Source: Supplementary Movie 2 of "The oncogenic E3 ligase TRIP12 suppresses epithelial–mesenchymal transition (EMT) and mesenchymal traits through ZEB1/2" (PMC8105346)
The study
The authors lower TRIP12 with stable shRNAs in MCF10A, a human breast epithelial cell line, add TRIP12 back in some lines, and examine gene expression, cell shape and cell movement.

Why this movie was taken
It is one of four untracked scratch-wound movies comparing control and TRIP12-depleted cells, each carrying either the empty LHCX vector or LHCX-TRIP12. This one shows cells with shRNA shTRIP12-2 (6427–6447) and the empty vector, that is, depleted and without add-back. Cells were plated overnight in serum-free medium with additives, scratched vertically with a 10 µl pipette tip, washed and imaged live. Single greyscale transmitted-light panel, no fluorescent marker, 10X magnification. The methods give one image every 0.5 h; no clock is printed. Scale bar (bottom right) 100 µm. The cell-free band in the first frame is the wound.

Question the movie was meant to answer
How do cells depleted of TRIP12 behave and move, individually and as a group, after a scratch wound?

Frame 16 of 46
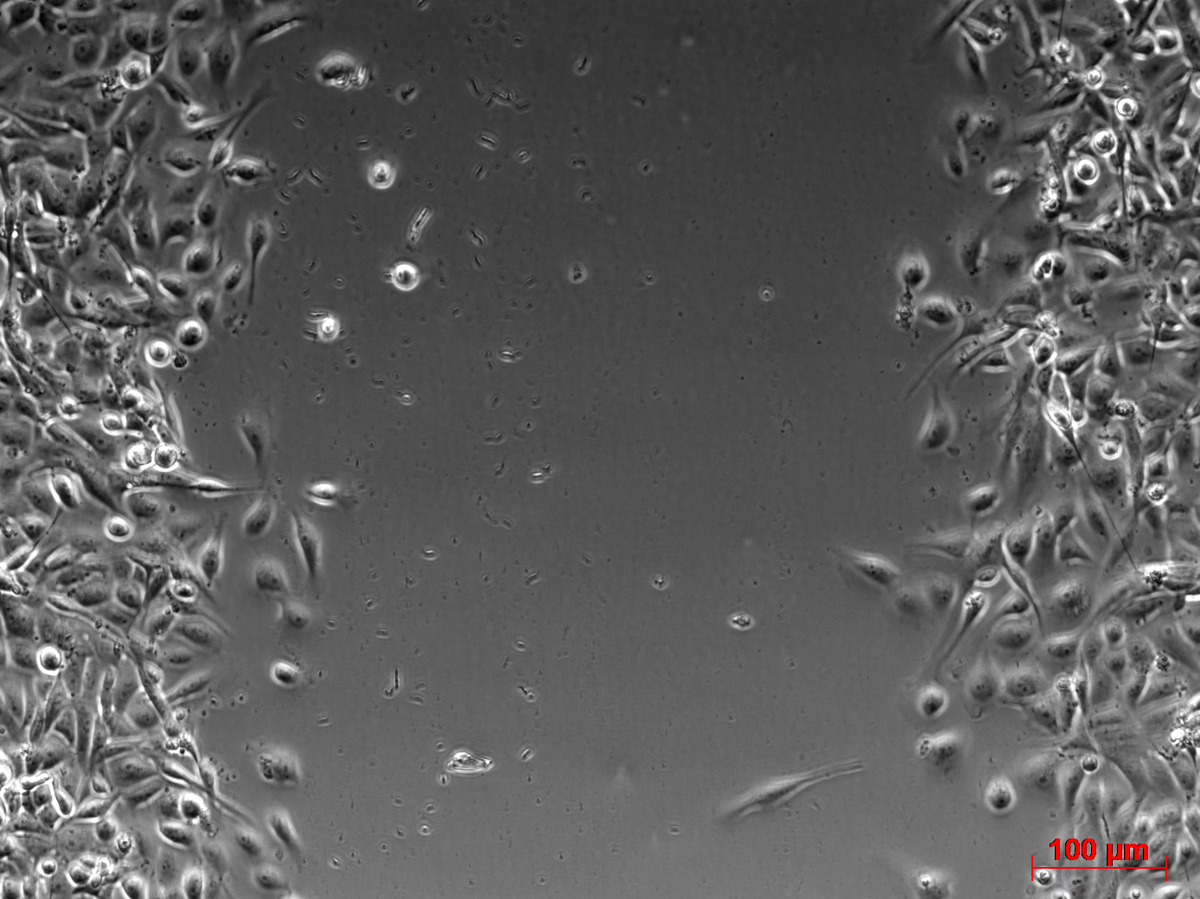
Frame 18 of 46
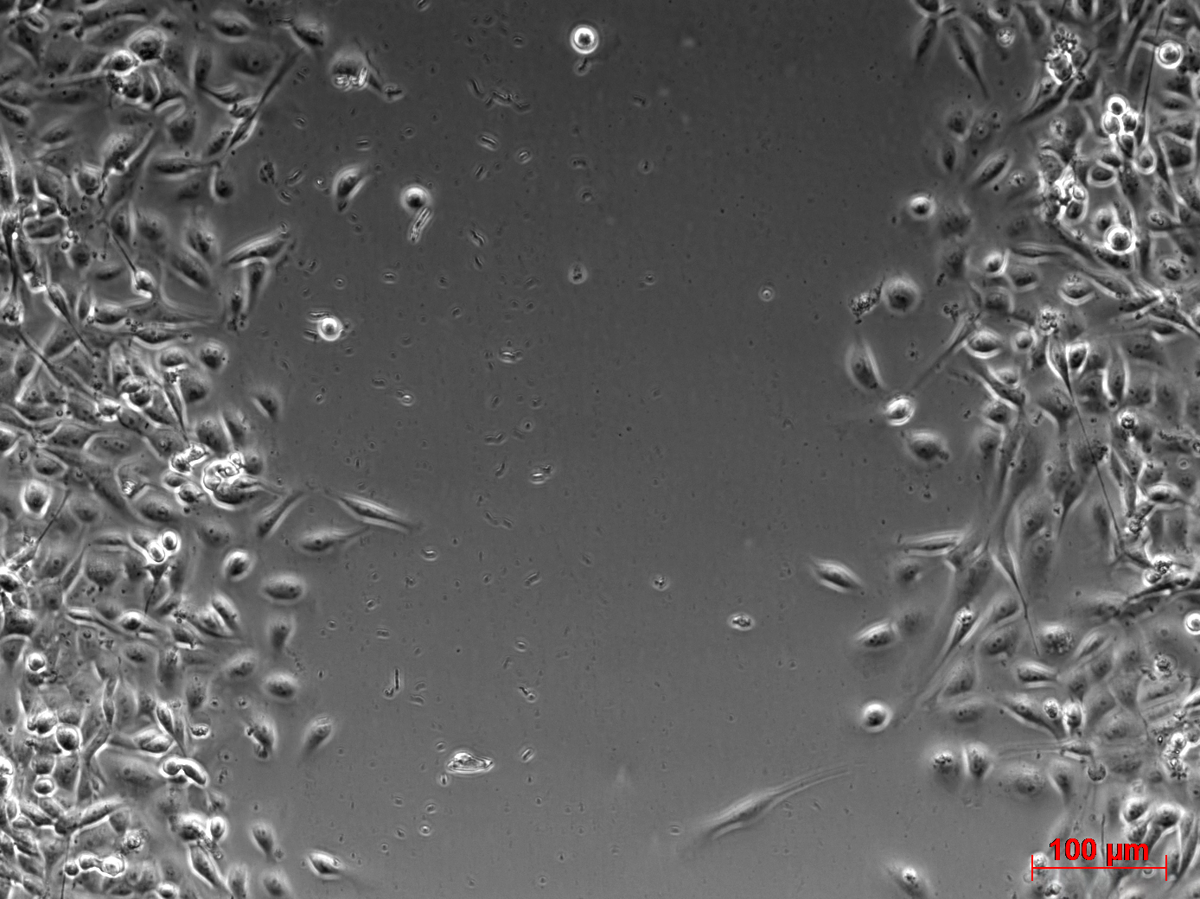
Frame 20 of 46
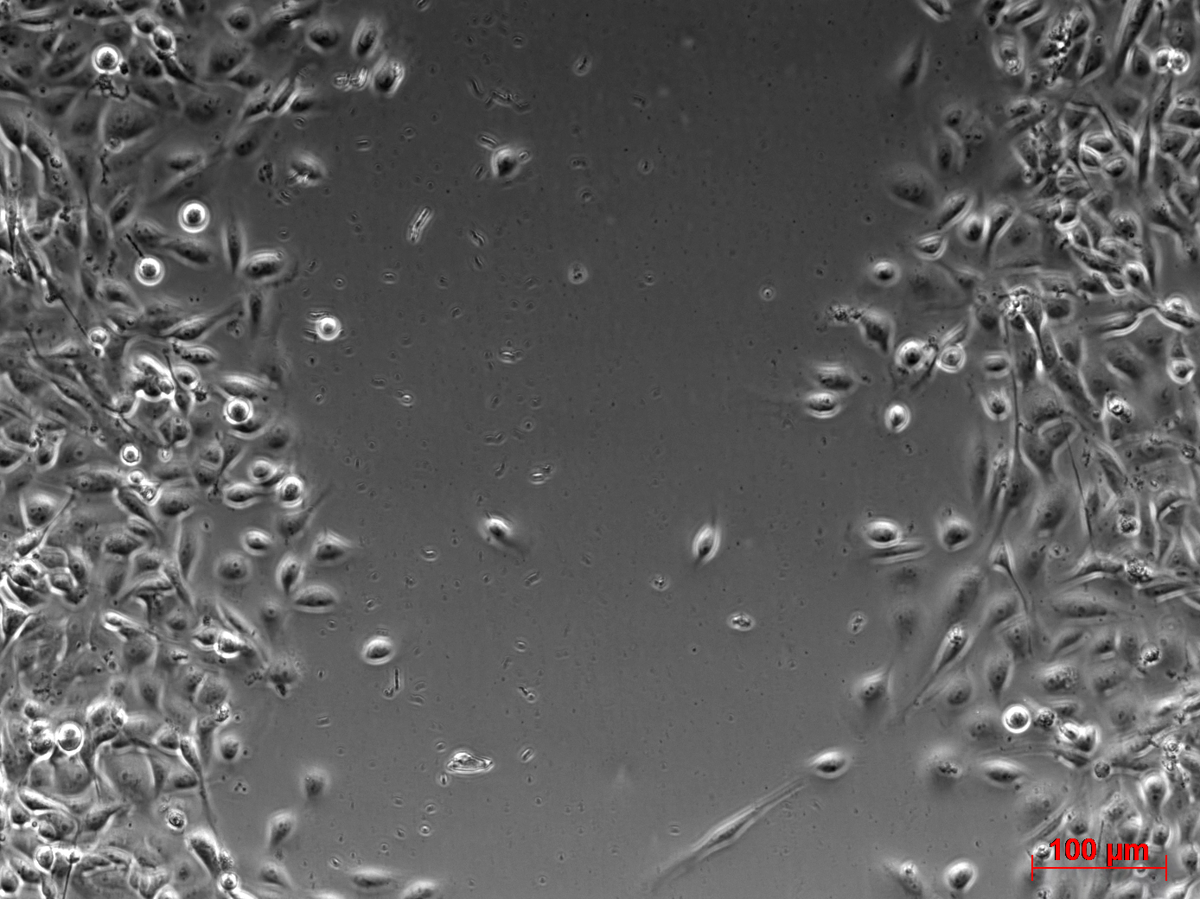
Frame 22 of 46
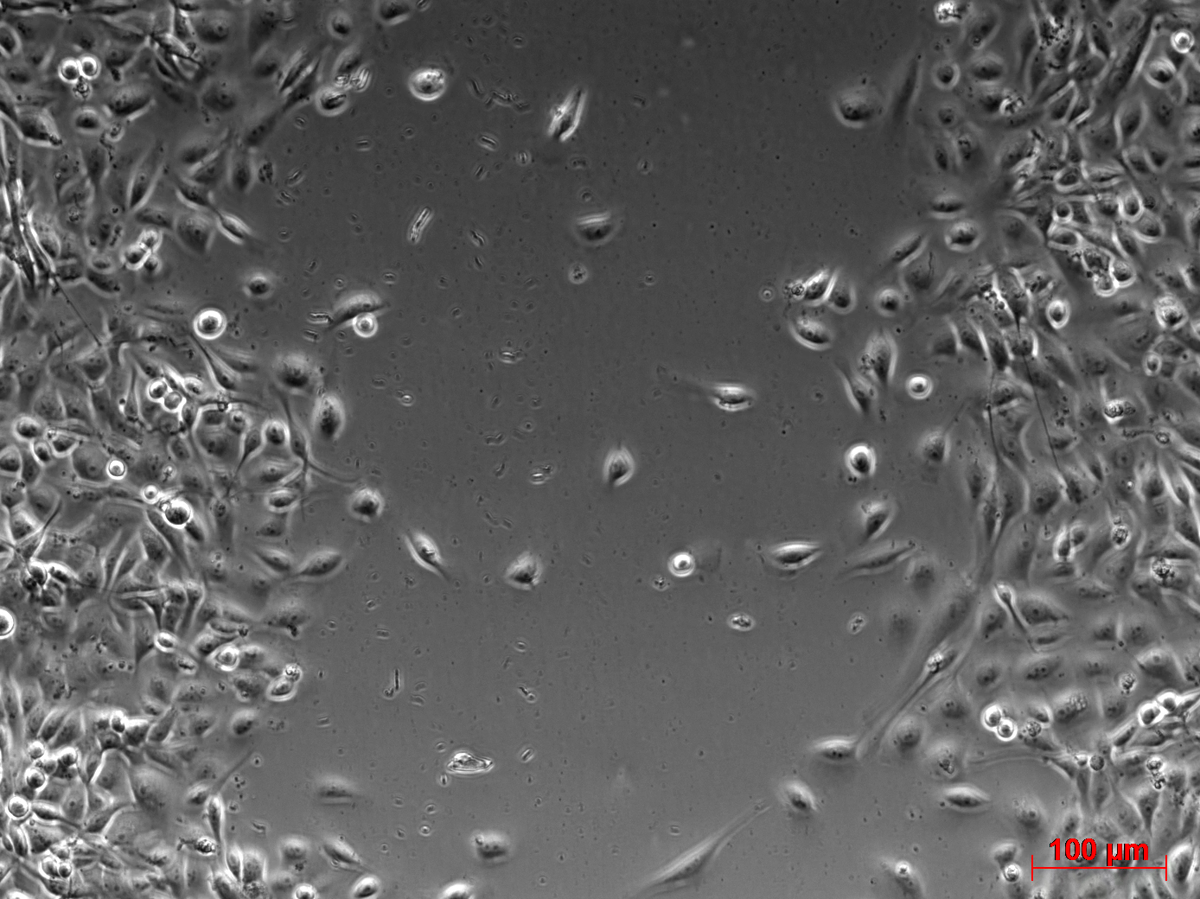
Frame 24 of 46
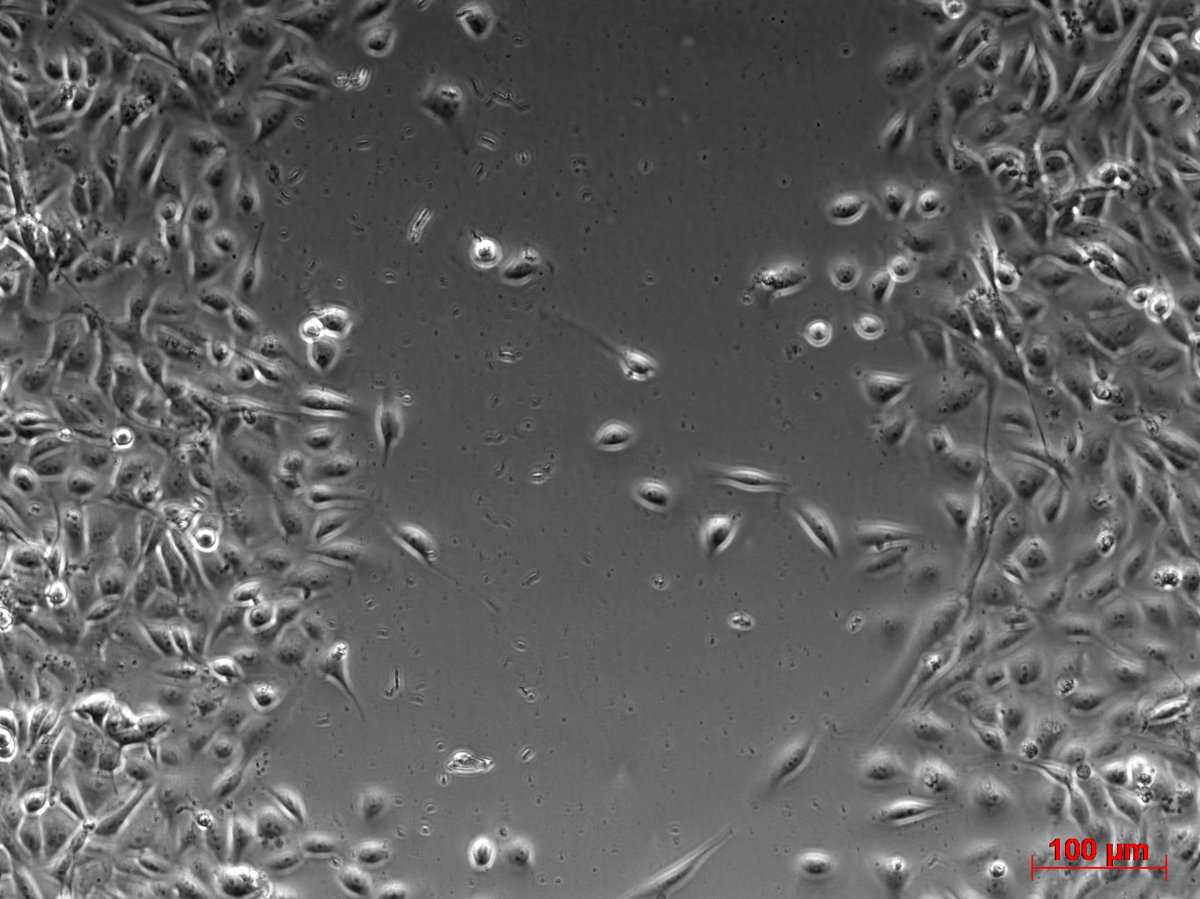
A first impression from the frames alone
Scouts line up in one corridor across the gap, starting near a persistent margin strand. A strand projects from the left edge at almost constant height from about frame 6 to 17, and a runner leaves it (frames 17-20). By frame 22 about five or six separate cells lie in a nearly straight row across the whole wound at similar height, while the regions directly above and below are much emptier. In frame 24 scouts still cluster around mid-height, and the first bridge later forms near there. Independent random dispersal would not obviously make a row. Possible guides are matrix trails left by early runners, a groove in the dish, or the simple fact that both margins shed cells there.

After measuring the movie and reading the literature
A chance row of crossing cells, no corridor
Five loose cells briefly line up across the wound, but four that could be traced came from both sides and mostly left the edges near that height anyway, and a row this tight is expected by chance about one time in three.

The test that would support a guided corridor came out against it: when tracked cells keep their own starting points but their vertical movement is mirrored or shuffled, as many share a band at frame 22 in 70-77% of cases. Complete tracking and trail staining could not be done here.

What is there. TRIP12-depleted breast cells leave the wound margin singly. A projection stands out from the left margin at nearly constant height, clear from frame 8, and one runner leaves it. At frame 22, five of 17 free cells lie within about 50 um of height and span most of the gap. The wound just below is nearly empty; above it are six cells.

Is the row special? A row as tight arises somewhere in 32% of fields with random heights, and no frame from 20 to 24 is significant at any width. Seven cells would have been needed. Mid-height does hold about twice the uniform expectation for several frames, but this local excess is gone by frames 28-29 and closure is diffuse.

Where did the five come from? The authors' tracks in Movie 6 cover three and one more was traced by eye. Two came from the left strand or just below it, one from the right margin at the same height, and one from about 200 pixels lower, climbing diagonally. The fifth is ambiguous. So shared exit height plus crossing explains the row; the first reader offered this as the simplest option. Why the margins shed there is untested.

Evidence for path reuse. Purple stayed within 21 pixels of cyan's older path in three of four frames, and reuse over nine tracks exceeds random heights weakly (0.187 against 0.115, p=0.08). But olive and peach reached the row over dish without older digitised paths, and reuse does not exceed mirrored tracks (p=0.37). In Movie 11 one cell runs beside another for a few frames and then turns away. Nine selected tracks cannot exclude weak trail following. The empty gap shows no groove.

Repeats. The one independent depleted wound shows no height clustering; control and add-back wounds have too few free cells to test.

The source paper already calls these tracks chaotic, random and frequently overlapping (Fig 4b). Trail following is known in MDCK and MCF10CA cells, but this movie does not show it. My judgement, an inference at about 85%, is a chance row in this one wound.

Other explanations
(1) Trails left by early runners. For: shown in other cells (PMC8257581, PMC9091308); 1 of 3 tracked row cells (purple) stays close to an older path; a cell lies on the red cell's path at lower right in frames 20-21; in Movie 11 the dark-red track runs beside the yellow one to about frame 20, then turns away. Against: olive and peach reached the row over dish with no older digitised path; launch-matched tests p=0.37 and 0.70-0.77. Only nine selected tracks, and the positive control reached only 0.265, so weak trail following is not excluded. About 8% as a real contributor to the row.
(2) Groove in the dish. Against: the scratch is vertical, across the row; no feature at y 500-590 in the empty gap (SD 0.19 against 0.21 overall) and debris sparser there. About 1%.
(3) Leader-driven finger at the strand. For: strand is real; 1 of 5 row cells left it and 1 of 5 left just below. Against: peach and purple did not. About 5% as sole cause.
(4) Imaging artefact. Against: smooth frame differences, small drift, same cells in Movie 6. About 1%.

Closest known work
Nearest: PMC8105346 (source, opened): same wound; already reports random, overlapping single-cell tracks; left over is only the momentary row, which is not above chance. PMC8257581 (opened, passages): MDCK, Caco2 and RPE1 cells influenced by long-lived footprints (fibronectin and laminin shown for MDCK); same idea as the suggested trail, but with conditioned substrates. PMC9091308 (opened, passages): MCF10CA cells follow hyaluronan-coated vesicle-rich trails; related cell series, not a TRIP12 wound. PMC10431708 and PMC6110746 (search abstract only): fibroblast tracks guiding cancer cells; leader emergence at wound margins. Nothing is left as new.

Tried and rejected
Two automatic segmentations missed cells or caught debris, so positions were hand read. Tested: band scan (three widths, two gap definitions), bin and band occupancy, path reuse against two nulls with one constructed follower, groove and debris profiles, launch-matched band tests, nearest older path. Random heights alone was too lenient, as it ignores where cells leave the margin. My first draft said the row cells came from different heights; tracing narrowed that, since 3 of 4 began near the same height. Not run: complete tracking of all cells; staining. Movie 9 positions come from one contact sheet and are the least precise.

